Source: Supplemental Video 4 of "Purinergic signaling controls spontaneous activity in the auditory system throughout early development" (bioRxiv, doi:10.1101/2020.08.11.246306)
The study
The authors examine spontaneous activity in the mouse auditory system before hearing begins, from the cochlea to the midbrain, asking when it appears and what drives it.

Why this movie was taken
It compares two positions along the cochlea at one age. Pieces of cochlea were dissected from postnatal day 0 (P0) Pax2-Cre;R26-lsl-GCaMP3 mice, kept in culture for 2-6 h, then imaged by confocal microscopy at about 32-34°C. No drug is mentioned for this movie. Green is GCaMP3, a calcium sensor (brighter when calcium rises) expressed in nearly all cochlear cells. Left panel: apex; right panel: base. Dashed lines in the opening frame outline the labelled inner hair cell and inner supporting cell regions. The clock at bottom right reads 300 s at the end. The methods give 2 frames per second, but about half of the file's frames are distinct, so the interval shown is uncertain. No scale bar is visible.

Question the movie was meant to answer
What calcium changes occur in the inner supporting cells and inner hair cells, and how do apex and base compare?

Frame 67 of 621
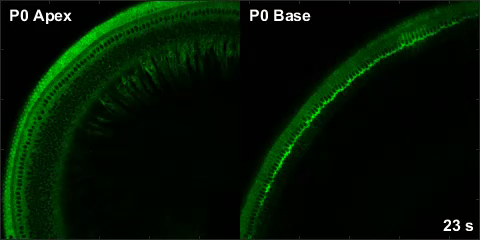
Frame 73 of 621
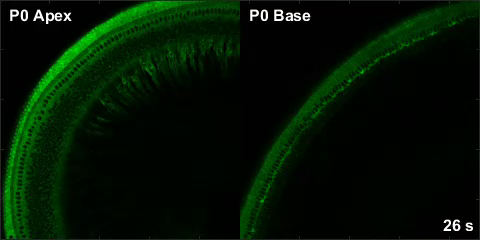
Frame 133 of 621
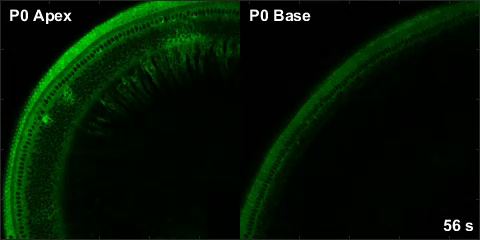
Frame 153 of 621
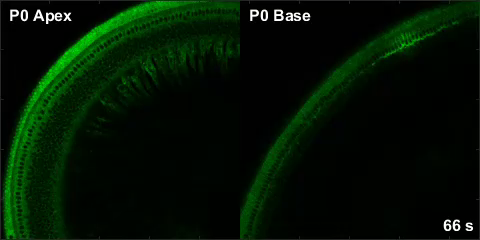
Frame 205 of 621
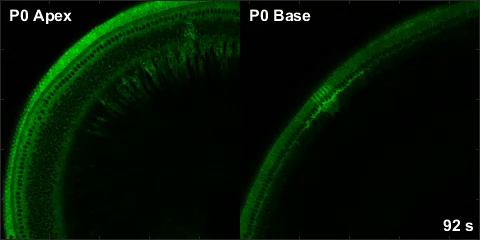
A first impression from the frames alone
Basal striped foci seem to return to a few fixed positions along the row. By eye in the sheets, the striped focus at 23 s (frame 67), 66 s (frame 153) and 256 s (frame 532) lies at nearly the same place. The foci at 92 s (frame 205) and 194 s (frame 408) nearly coincide. So do those at 78 s (frame 178) and 291 s (frame 603). The two striped groups at 265 s (frame 551) lie near the earlier 20 s and 140 s foci (frames 61 and 302). If real, release is not uniform along the base: certain supporting-cell groups act as recurrent pacemakers, so particular hair cells and their future frequency channels would be driven together repeatedly. The notes mention only one such repeat. Many events on a short visible row can overlap by chance, so this needs statistics.

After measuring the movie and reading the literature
Basal supporting-cell bursts show no clear hotspots
Calcium bursts in supporting cells at the base of one newborn mouse cochlea sometimes return to the same place, but in five minutes no more often than randomly placed bursts would, so this movie does not show fixed pacemaker sites, although one weak site could be missed.

What could not be run comes first: there is no second base filmed this way and no longer recording, so this concerns one base for 300 s.

Before hearing, supporting cells beside the inner hair cells release ATP in local bursts that excite nearby hair cells. If bursts kept starting from the same cells, particular future frequency channels would be driven together repeatedly. The first reader thought the striped foci at the base did this.

I straightened the hair cell row into a 335-px line and plotted activity against time. The foci are real, drift is at most 0.05 px, and there are 31, not the 11 listed. Three of the reader's 6 pairs lie within 2 hair cells; the foci at 92 and 194 s, said nearly to coincide, are 4.1 apart.

The inference fails. Of 465 pairs of foci, 15 lie closer than 8 px, against 22.6 for random placement. Other distances and cut-offs, the medial band and onset positions show no excess. Activity covers 95% of the row. A triple as tight as the reader's appears in 99% of random sets of 26.

I checked the method by pasting real foci into a quiet background. Three hotspots holding half the foci are caught 85% of the time, four 69%, but one site holding 15% only 29%. The detector also loses some close pairs, so the apparent spacing is partly its own effect. Several strong hotspots are unlikely; one weak site is not excluded. The best candidate is near x=260, where 4 of 31 foci start within 5 px (p 0.11-0.32) and share a brightest cell.

Cell-level repeats lean the other way at the loosest cut-off (13 pairs against 6.9, p=0.03) but not at stricter ones. A lone supporting cell at x=203 recurred 3 times with little hair cell response, noticed after the fact.

The middle-turn videos (apparently one cochlea) and the apex panel show no significant excess; Video 2 comes closest, p=0.08. Neuron events in the base are too few to test.

The source paper does not test recurrence. It centres events on their mass, and Figure 6E shows differently timed events tiled along the row. The nearest other paper uses 'hotspot' for a strong igniting wave, not a fixed place.

Verdict: some repeats are real, but they are what chance gives. Fixed pacemaker groups are not supported, and what places each burst is untested.

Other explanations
1. Several strong pacemaker groups, as the reader proposed. For: 3 of the 6 named pairs within 2 IHCs. Against: no excess of close pairs by centre, onset, coverage or medial band; 0 of 80 simulated runs with 3 or 4 hotspots looked like the movie. About 3%.
2. One weak recurrent site near x=260. For: 4 of 31 foci, onsets within 5 px, same brightest cell. Against: p 0.11-0.32, chosen after the fact. About 10%, not excluded.
3. Focus or brightness bias. Against as main cause: foci are seen on 95% of the row. It may explain the bright cell at x=257. About 3% as main cause.
4. Mild local spacing or refractoriness, compatible with the best explanation. For: same-place pairs within 60 s 4 against 9.0, p=0.02, one of nine tests at that cut-off. Against: gone at 15-30 s; Video 2 p=0.09; apex p=0.37; the detector itself loses close pairs. About 15%.
5. Drift or display artefact. Excluded for drift: at most 0.05 px.

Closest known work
Source preprint 10.1101/2020.08.11.246306 (opened): same events and striped phalangeal cells; no recurrence test.
Nearest other paper: PMC13402436 (opened by passages), rat P4-P7 'hotspot Ca2+ waves' that trigger a long 'Ca2+ lightning' stripe. It describes waves as seemingly random and finds non-Poisson timing; 'hotspot' there means a strong igniting wave, and no fixed recurring place was seen in the passages read. Different species and age.
PMC11695946 (opened by passages): in vivo mouse; waves synchronise about 7-8 IHCs; no fixed sites in the passages read, and no calcium rise in phalangeal cells between active IHCs.
PMC7015667 (opened by passages): event positions along the midbrain tonotopic axis at P6-P8, not in the cochlea.
PMC6262317, PMC13237392, PMC8871368 (opened by passages): nothing found on recurring sites.
What is left as new: only a negative test of recurrence in one P0 base.

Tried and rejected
No excess clustering: peak centres at four cut-offs, onsets, multi-cell foci, medial band, coverage, reader's own foci, merge-aware null, re-detected pasted foci. Persistence between Videos 2 and 3: none. Refractoriness: weak, not replicated in apex. Apparent slight regularity: partly a detector effect, since uniform pasted foci gave 0.85.
Measurements that lean against my reading: cell-resolved peaks, 13 pairs <3 px against 6.9 (p=0.03) at the loosest cut-off, p=0.06 and 0.53 at stricter ones (peaks snap to the cell grid and bright cells, which the uniform null ignores); small-event pairs p=0.004-0.03; Video 2 p=0.08 at one IHC distance; tightest onset triple in multi-cell foci p=0.06 before snapping to cells, 0.22 after.

